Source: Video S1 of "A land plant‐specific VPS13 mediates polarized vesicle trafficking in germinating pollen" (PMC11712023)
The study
The authors study how Arabidopsis thaliana pollen goes from a resting grain to a growing pollen tube. They focus on AtVPS13a, a member of the VPS13 family, generally thought to move lipids between organelles, and follow it with live imaging, mutants and biochemistry.

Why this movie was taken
It is part of the basic description of where the protein is in living pollen. The pollen comes from a gene-targeted line in which the fluorescent protein Venus was added to the end of the plant's own AtVPS13a gene. Pollen is in liquid germination medium with epibrassinolide, no stigma present, imaged by confocal microscopy. Three stacked panels appear to be Venus fluorescence in false colour (top), transmitted light (middle) and their overlay (bottom). No colour key is given; warm colours and white probably mean brighter signal. The pollen wall also autofluoresces. One frame per minute, printed clock -20 to 39 min; what 0 min marks is not stated. No scale bar is visible.

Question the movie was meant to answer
How is AtVPS13a:Venus distributed in a pollen grain during germination, and does this change over time?

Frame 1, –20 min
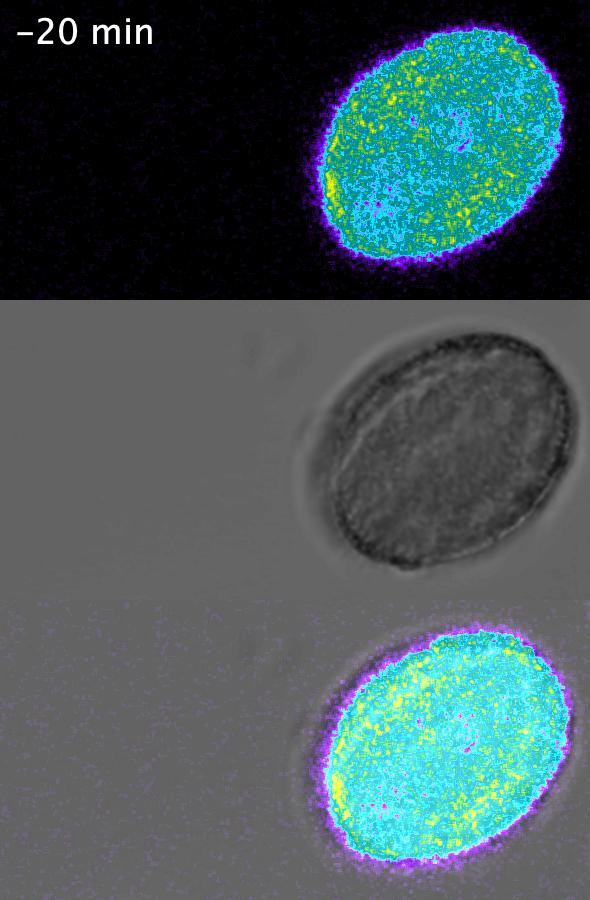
The mature Arabidopsis pollen grain is a vegetative cell carrying two sperm cells inside a patterned exine wall, with thinner intine beneath and three apertures. On a stigma or in germination medium, it rehydrates, restarts metabolism, polarises its actin and vesicle traffic toward one site, and pushes out a tube by tip growth powered by turgor. That needs a rapid supply of membrane, and VPS13 proteins, which in other organisms act as bridges for bulk lipid flow between organelles, could contribute. Because Venus is fused to the plant's own AtVPS13a gene, the signal should report protein at near-native levels, and the movie asks whether it relocates as the grain activates.

At present the grain appears hydrated but not germinated: it is a plump oval with an unbroken outline and no tube. AtVPS13a:Venus fills most of the cytoplasm with a grainy texture, so there is no strong polarity yet. Somewhat brighter patches lie along the periphery, including one at the end of the grain, and a few weaker areas inside may be the nucleus, sperm cells or vacuoles. That peripheral patch could be early enrichment, but wall autofluorescence or uneven focus could also produce it, so only its persistence or growth would be informative.

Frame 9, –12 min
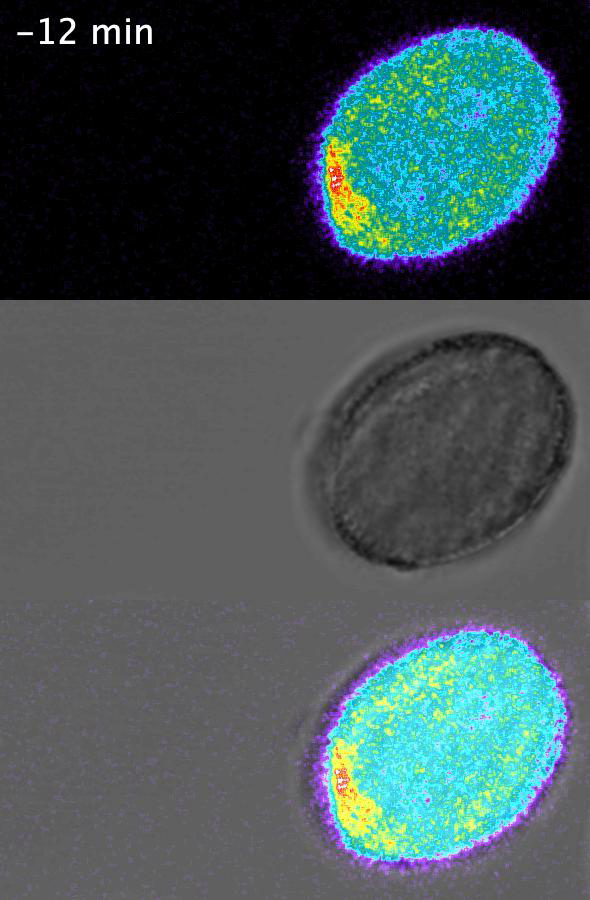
The grain is polarising before it changes shape: AtVPS13a:Venus gathers at one end, where a faint patch has become a bright crescent just beneath the wall. The enrichment is visible within the first minute, is strong by about –16 min, then wavers in peak brightness while spreading along the cortex and a little deeper into the cytoplasm. The outline stays smooth, so no tube has emerged. Sustained growth at one site makes wall autofluorescence or uneven focus, raised earlier, unlikely as the main cause.

A build-up over minutes fits redistribution of existing protein better than new synthesis, probably as AtVPS13a-bearing membranes are carried or captured there. In other Arabidopsis pollen, vesicles carrying ARO1-GFP flare transiently beneath the future germination site, while F-actin gathers in the opposite half of the cell [PMC4404733]. This may therefore be that site, with lipid supply being positioned ahead of demand, but the crescent need not mark an actin patch. Locally denser cytoplasm could also contribute, and only tube emergence here would confirm the site. The weaker internal areas shift and soften, suggesting that the cytoplasm is moving.

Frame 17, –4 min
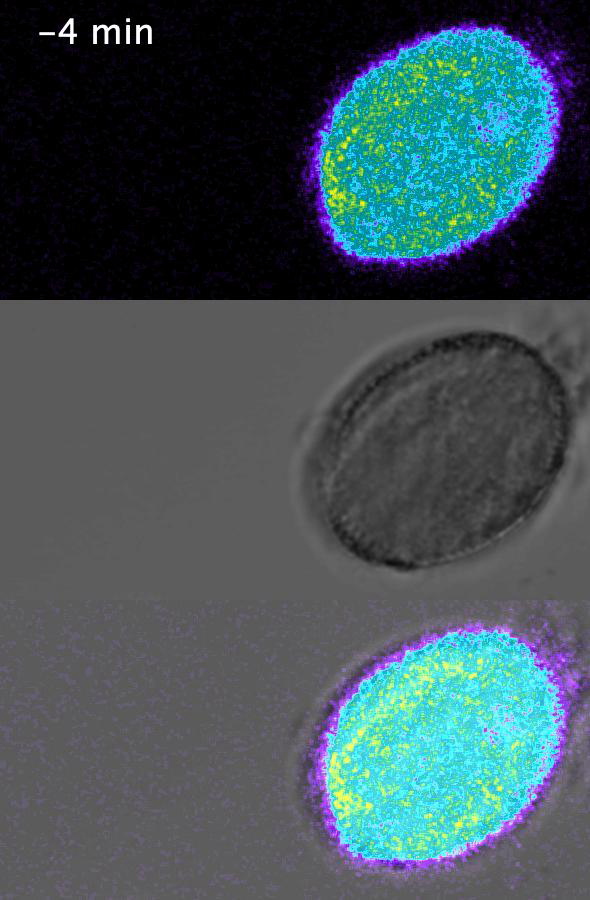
The grain has lost most of its polarity without germinating: the AtVPS13a:Venus crescent peaked at –11 min and then dispersed within about two minutes. As the crescent thins at –10 min, a weaker band extends from it along one flank, and by –9 min faint signal runs along much of that side while the pole keeps only a small remnant. The enrichment is essentially gone by –8 min. A weaker patch returns at the same end around –6 to –5 min, then thins again. Average signal in the rest of the grain stays similar and the outline is unchanged, which argues against bleaching or a large focus shift and suggests that the protein spread out along the cortex; degradation is not excluded.

The recurrence suggests that this cortex keeps some positional memory, while the actin or membranes holding AtVPS13a there probably turn over within minutes. Brief flares of this kind are known for vesicle-associated ARO1-GFP in Arabidopsis pollen shortly before germination [PMC4404733], so loss of the crescent need not mean loss of the site. A signal-poor area inside, possibly a nucleus or vacuole, sharpens and then shifts toward the opposite end, consistent with cytoplasmic movement. Blurred, weakly fluorescent material appears outside that end by –5 min; its origin is unclear, perhaps a neighbour, and the intact grain gives no sign of bursting.

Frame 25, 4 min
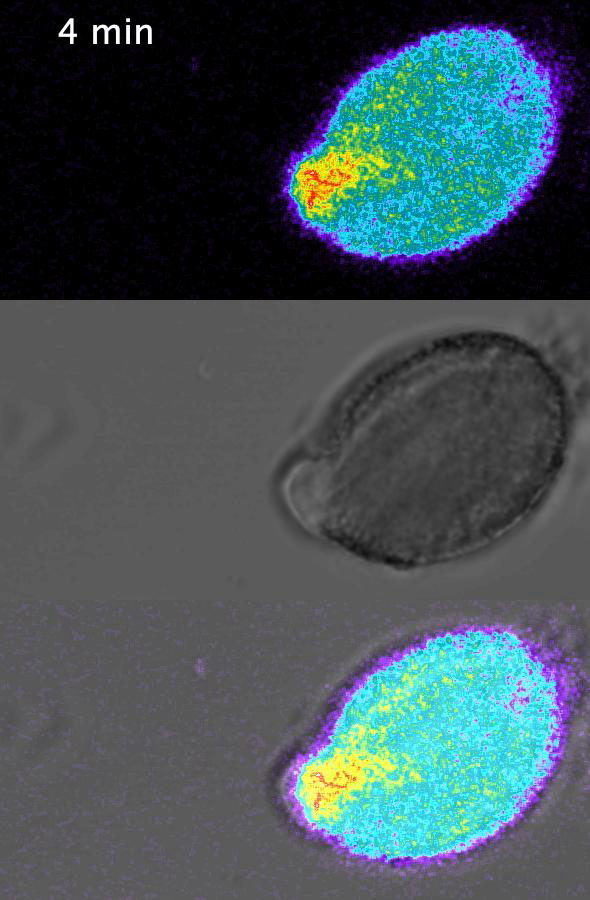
The grain has germinated: turgor is pushing the vegetative cell out through a locally yielding wall, and AtVPS13a:Venus concentrates where the new surface forms. The end of the grain begins to swell at 0 min, while only a modest cortical patch of AtVPS13a lies beneath it. The patch strengthens and reaches inward from 1 min, and by 3 min a rounded, clear-walled bulge holds the brightest signal. Zero therefore probably marks germination onset, and the wall starts to yield before the main accumulation. In ARO1-GFP pollen, too, the bulge expands before vesicles collect strongly in it [PMC4404733].

The bulge emerges at the end that held the earlier crescent, so the site outlasted the lost enrichment. The strongest accumulation of this interval coincides with outgrowth, when membrane demand should rise steeply. By 4 min a bright wedge runs from the bulge back into the grain, suggesting AtVPS13a-bearing membranes or dense cytoplasm streaming between the two, probably along actin; its direction is not resolved. Less exine over the bulge could brighten it, but would not explain the wedge inside. Meanwhile the signal-poor area shifts farther toward the opposite end.

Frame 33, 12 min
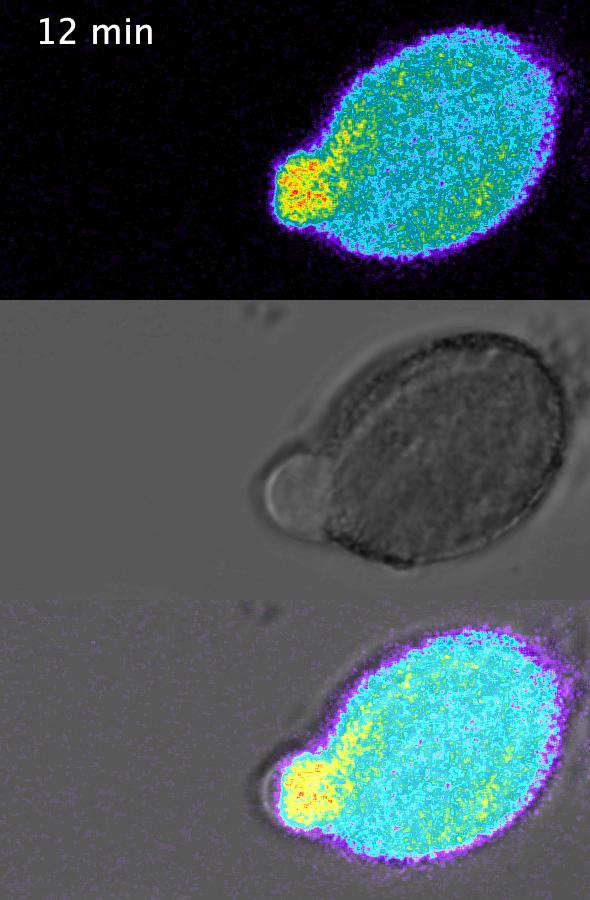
The grain has made its bulge quickly and then nearly stopped extending it, so this is a pause between wall breakout and sustained tube growth. Almost all the expansion is complete by about 5–6 min; afterward the dome keeps nearly the same size. AtVPS13a:Venus in the dome peaks at about 6 min, just after the fast expansion, then declines gradually through 12 min while staying well above the grain body. Enrichment therefore roughly follows the expansion with a slow decay, as expected if delivery weakens when growth does, although dense cytoplasm could also raise the signal. A slow, rounded bulging phase before tube growth is normal for germinating Arabidopsis pollen [PMC4404733], so the growth machinery may be reorganising during this pause.

The wedge inside the grain fades by 7 min as the dome reaches its brightest, consistent with delivery into it, though direction is not resolved. A weaker patch then appears along one flank of the grain, and a new streak links the dome's neck to the opposite flank at 12 min, suggesting intermittent exchange. The signal-poor area at the far end fades, probably through cytoplasmic movement.

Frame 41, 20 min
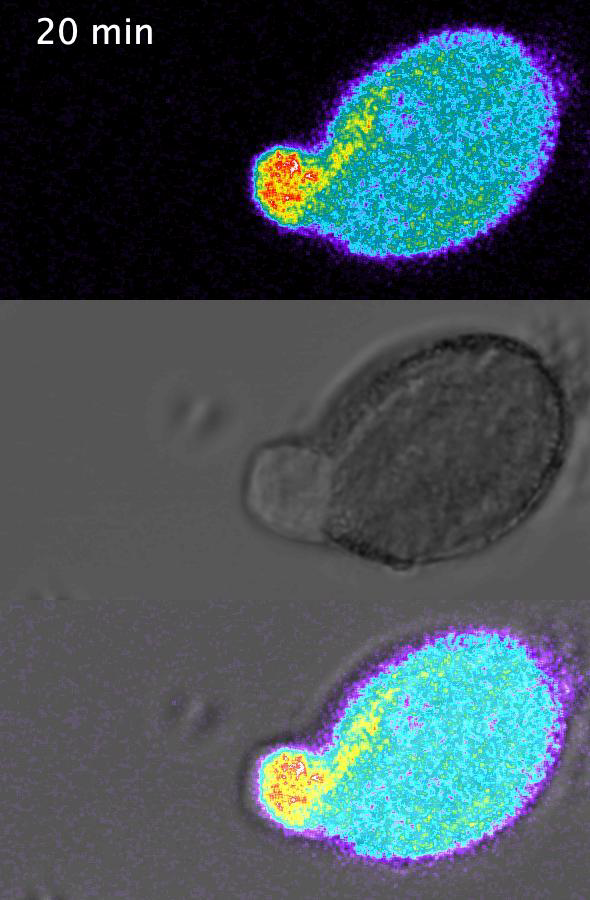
The pause is ending: the vegetative cell is extending its dome again, and AtVPS13a:Venus refills it as growth resumes. The dome barely advances until about 17–18 min, then lengthens more clearly by 19–20 min, though it is still a short, blunt protrusion rather than an established tube. Its AtVPS13a signal rises briefly at 13 min, eases to a low at 17–18 min, then climbs to its strongest of this interval at 20 min. Enrichment and extension therefore recover together, but one-minute sampling cannot show which leads.

The wedge at the neck shrinks after 13 min and is nearly gone by 17 min. A narrow streak starts there at 19 min, and its inner end advances along one flank of the grain by 20 min, away from the dome. A signal-poor area, seen near the neck at 17 min, travels the same way just ahead of it, covering roughly a fifth of the grain's length between 18 and 20 min. Cytoplasm on this flank is therefore probably flowing inward, with replenishment of the dome along another path or out of the focal plane; growth of a tract that carries membranes outward cannot be excluded. The signal-poor area could be a vacuole or nucleus carried by this streaming.

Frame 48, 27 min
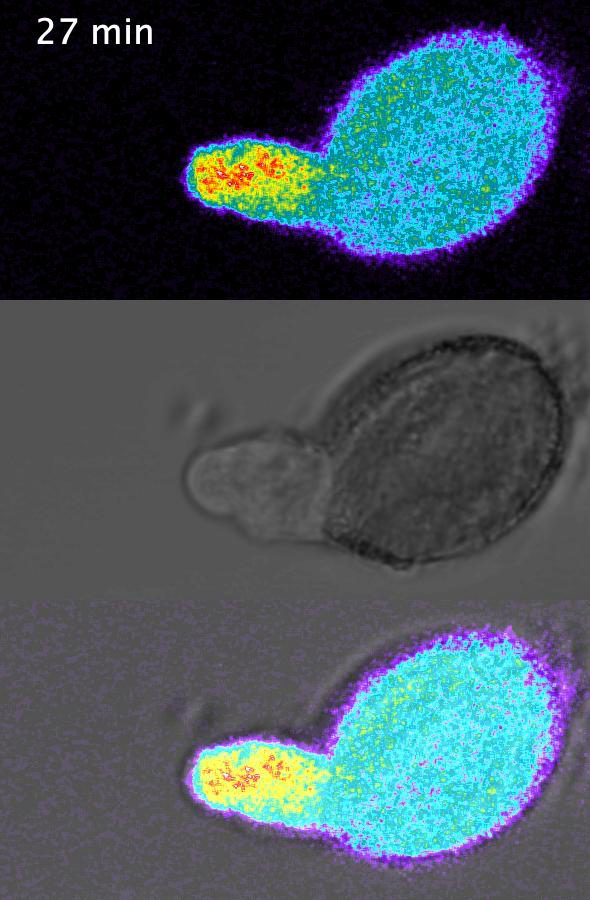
The vegetative cell is switching from swelling a dome to growing a tube. It extends in a short burst to 21 min, creeps until about 24 min, then accelerates sharply from 25 min to about a quarter of a tube width per minute. By 27 min a narrower, rounded apex projects from the broader dome, leaving a shoulder behind it. Wall yielding and secretion have probably become focused on a smaller apical domain while the older dome wall stiffens, as in other pollen tubes.

AtVPS13a:Venus is especially intense in the dome at 21–22 min, at the end of the burst, eases during the creep to 24 min, and rises again at 26 min as growth accelerates. Enrichment and extension thus rise together, though not in proportion: the later, faster growth brings no brighter signal. By 27 min the signal fills the front and centre of the young tube rather than a thin apical cap, fitting a pool of membranes or dense cytoplasm. The tube enlarges while staying bright, implying net entry of protein.

The flank streak keeps advancing into the grain, with its brightest part well away from the neck by 23 min, then fades almost completely by 27 min. This looks more like movement away from the dome than contents entering the tube, though dispersal or streaming out of focus may end it.

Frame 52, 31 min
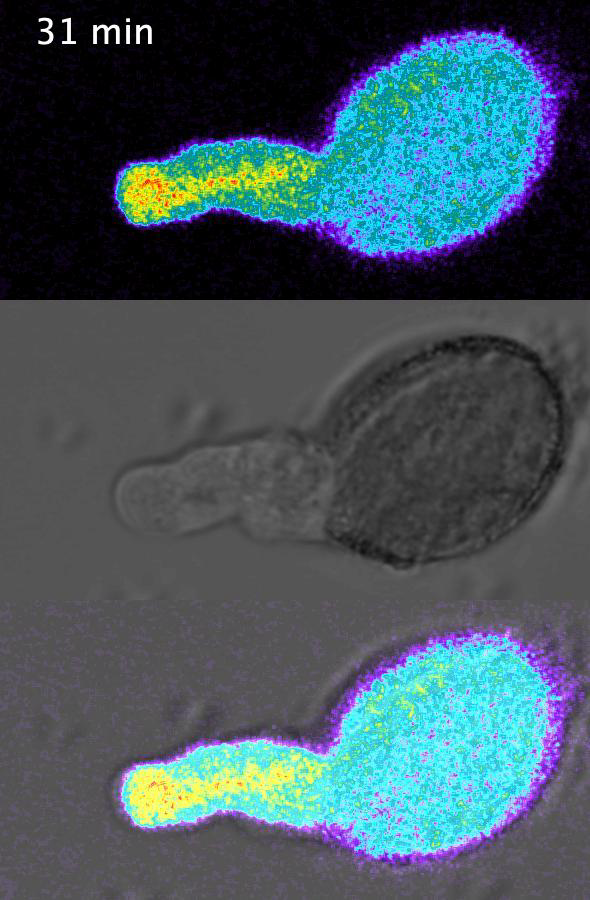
The vegetative cell is now growing by true tip extension, and AtVPS13a:Venus is sorting into an apical pool. The tube lengthens steadily to 30 min, then somewhat less in the last minute. New length appears at the narrow apex, while the older dome keeps its width and shoulder, supporting the idea that its wall has stiffened.

At 28 min the protein still fills most of the tube. By 30 min it is strongest in the apex with a patchy network behind, and by 31 min a central strand links the apex to the base while the flanks are weaker. The whole apical volume is labelled, so this fits a pool of membranes or dense cytoplasm better than plasma membrane alone. In other angiosperm tubes, material typically moves forward along the cortex and back through the centre, so the strand could be return flow, though supply remains possible. The peak signal falls from 27 min, probably because the pool is spreading through a larger tube. The weak flank patch in the grain fluctuates, giving no clear evidence of fresh delivery.

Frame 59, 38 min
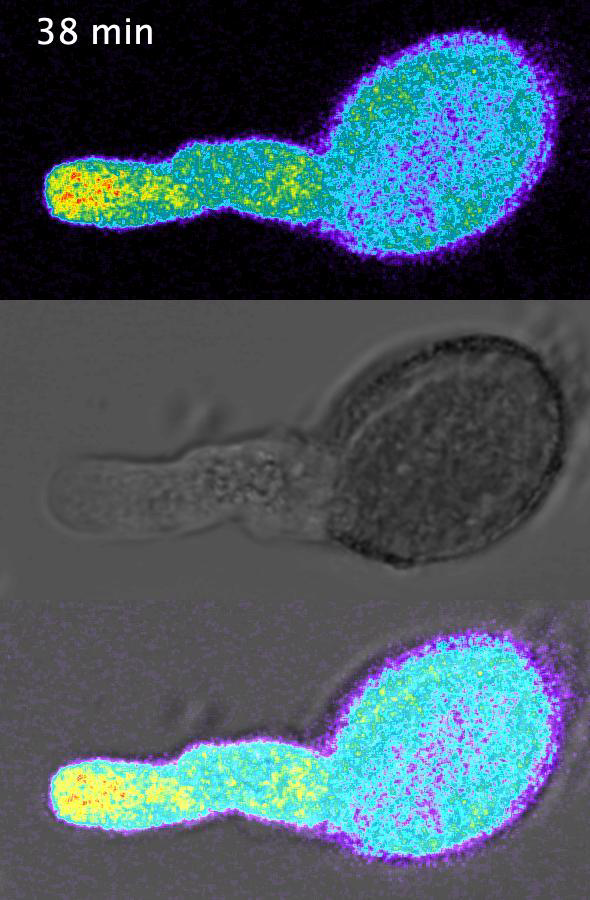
The vegetative cell is now sustaining tip growth and maintaining AtVPS13a:Venus as a pool that travels with the apex. The tube lengthens at about half its earlier peak rate to 35 min, almost pauses at 36 min and recovers by 38 min, while the dome keeps its shape. The pool stays bright as the tip advances, dipping only slightly around the pause, so protein must keep being supplied or retained there.

Behind the apex, the distribution is remodelled from minute to minute: the central strand breaks up, a bright focus appears near the base at 33 min, and a short streak trails the pool at 34 min and again at 37 min. This fits membranes circulating on actin, with direction unresolved.

From 36 to 38 min, a granular cluster moves from the neck into the mid-dome, where Venus is comparatively weak. The cluster is probably organelles or small vacuoles carried forward, not the AtVPS13a-rich pool. By 38 min the grain's centre also dims and looks coarser while its periphery keeps its signal, which fits vacuoles or organelles displacing cytoplasm there better than a uniform loss. In other Arabidopsis pollen, a vacuole forms in the grain during rapid tip growth [PMC4404733].

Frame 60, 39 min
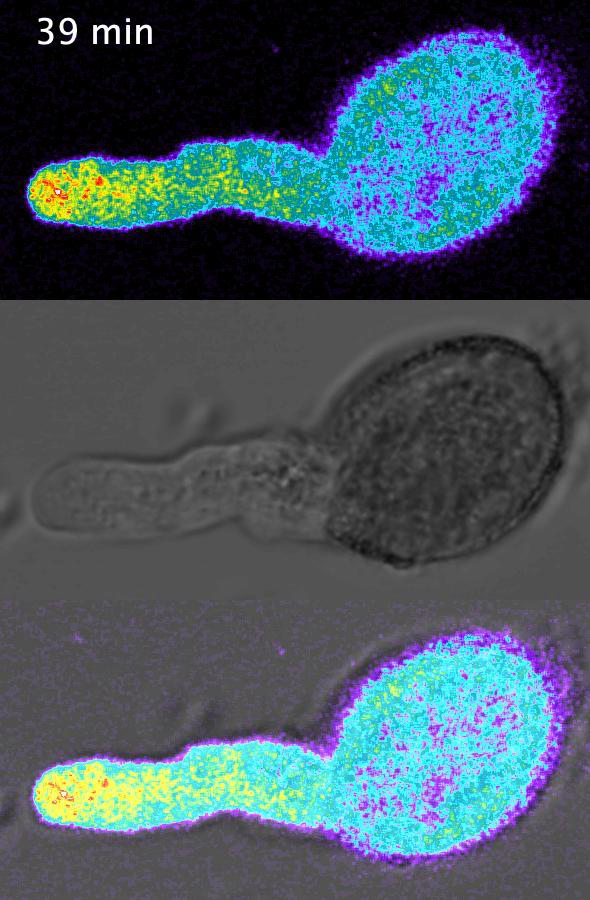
The vegetative cell is still growing at its tip, adding roughly a quarter of a tube width in this minute, and the AtVPS13a:Venus pool advances with the apex. The strongest signal stays in the foremost cytoplasm, with weaker, patchy signal trailing into the dome, so the pool is being renewed or retained rather than left behind.

The granular cluster has moved back from mid-dome to the neck, so its path is back-and-forth rather than steadily tipward. The Venus-poor zone shifts back with it, while mid-dome brightens, supporting the idea that these organelles or small vacuoles exclude the AtVPS13a-rich cytoplasm. Both probably ride actin-based streaming. The grain's centre loses still more Venus while its periphery does not, and its texture coarsens further, as if vacuoles or organelles are taking up more of the interior while the tube fills.

Overall, AtVPS13a enrichment appears at the future germination site, fades, returns with outgrowth and then follows the tip. That places it where membrane demand is high, but lipid transfer is not tested here, and without a free-Venus control dense cytoplasm could contribute.

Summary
The pollen vegetative cell breaks its symmetry, yields its wall at one site and switches to turgor-driven tip growth, which needs new membrane at the growing surface. From –20 min the grain is ungerminated, with AtVPS13a:Venus throughout the cytoplasm and a faint patch at one end. This patch becomes a cortical crescent by about –16 min, peaks at –11 min, spreads along one flank and disperses by –8 min, then partly returns. From 0 min the wall bulges at that same end, and the protein concentrates in the bulge from 1–3 min. Expansion largely stalls after 5–6 min, and enrichment peaks at about 6 min and then declines. A short growth burst at 19–21 min coincides with refilling of the dome, while a streak and a signal-poor area move along the grain flank away from it. Growth accelerates sharply from 25 min and a narrower tube emerges from the dome. From about 30 min the protein forms an apical pool that travels with the tip until 39 min, while patchy signal behind it is remodelled and the grain centre dims. Redistribution, probably on actin-driven membranes, explains this better than new synthesis alone.

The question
AtVPS13a:Venus is distributed through the cytoplasm but becomes polarised, and its distribution clearly changes over time. It marks the future germination site transiently (about –16 to –11 min), fills the emerging bulge (3–8 min), refills the dome (20–22 min) and stays strongest at the advancing apex (30–39 min). The movie answers the question clearly for this grain at whole-cell scale, but only partly overall. It does not resolve which organelles or membranes carry the protein, the route by which it reaches the tip, or whether it transfers lipid. With one grain and no free-Venus or wall-only control, dense cytoplasm or autofluorescence could contribute.

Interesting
First, the germination site seems to outlast AtVPS13a enrichment: the crescent disperses, yet the bulge emerges there, and the wall starts to move while enrichment is still weak. Vesicle-associated ARO1-GFP flares in the same way, often 9–12 min before germination [PMC4404733]. A pre-existing aperture or persistent polarity markers could hold the position. I am confident of the sequence but unsure of the cause; imaging ROP GTPase, actin and apertures in many grains would test it.

Second, enrichment rises and falls with growth: it peaks with bulging, fades in the pause, refills with the burst at 19–21 min and rises again at 26 min. It is not proportional to rate, because the dome is brighter at 21–22 min than during the fastest extension, at about 28–30 min. ARO1-GFP likewise peaks about 9 min before maximal elongation [PMC4404733], so loading of membrane machinery may precede fast growth. Confidence in that lead is low from one grain. Faster imaging with free fluorescent protein, a secretory marker and growth-rate cross-correlation, alongside *atvps13a* mutants, would test it.

Third, a granular cluster moves from neck to mid-dome and back (36–39 min), where AtVPS13a is comparatively weak. These may be vacuoles or organelles excluding AtVPS13a-rich cytoplasm. I am fairly confident of the movement but not of their identity; organelle markers and mild actin inhibition would help. The grain centre dims and coarsens over the same minutes while its periphery does not, which a vacuole marker could explain.

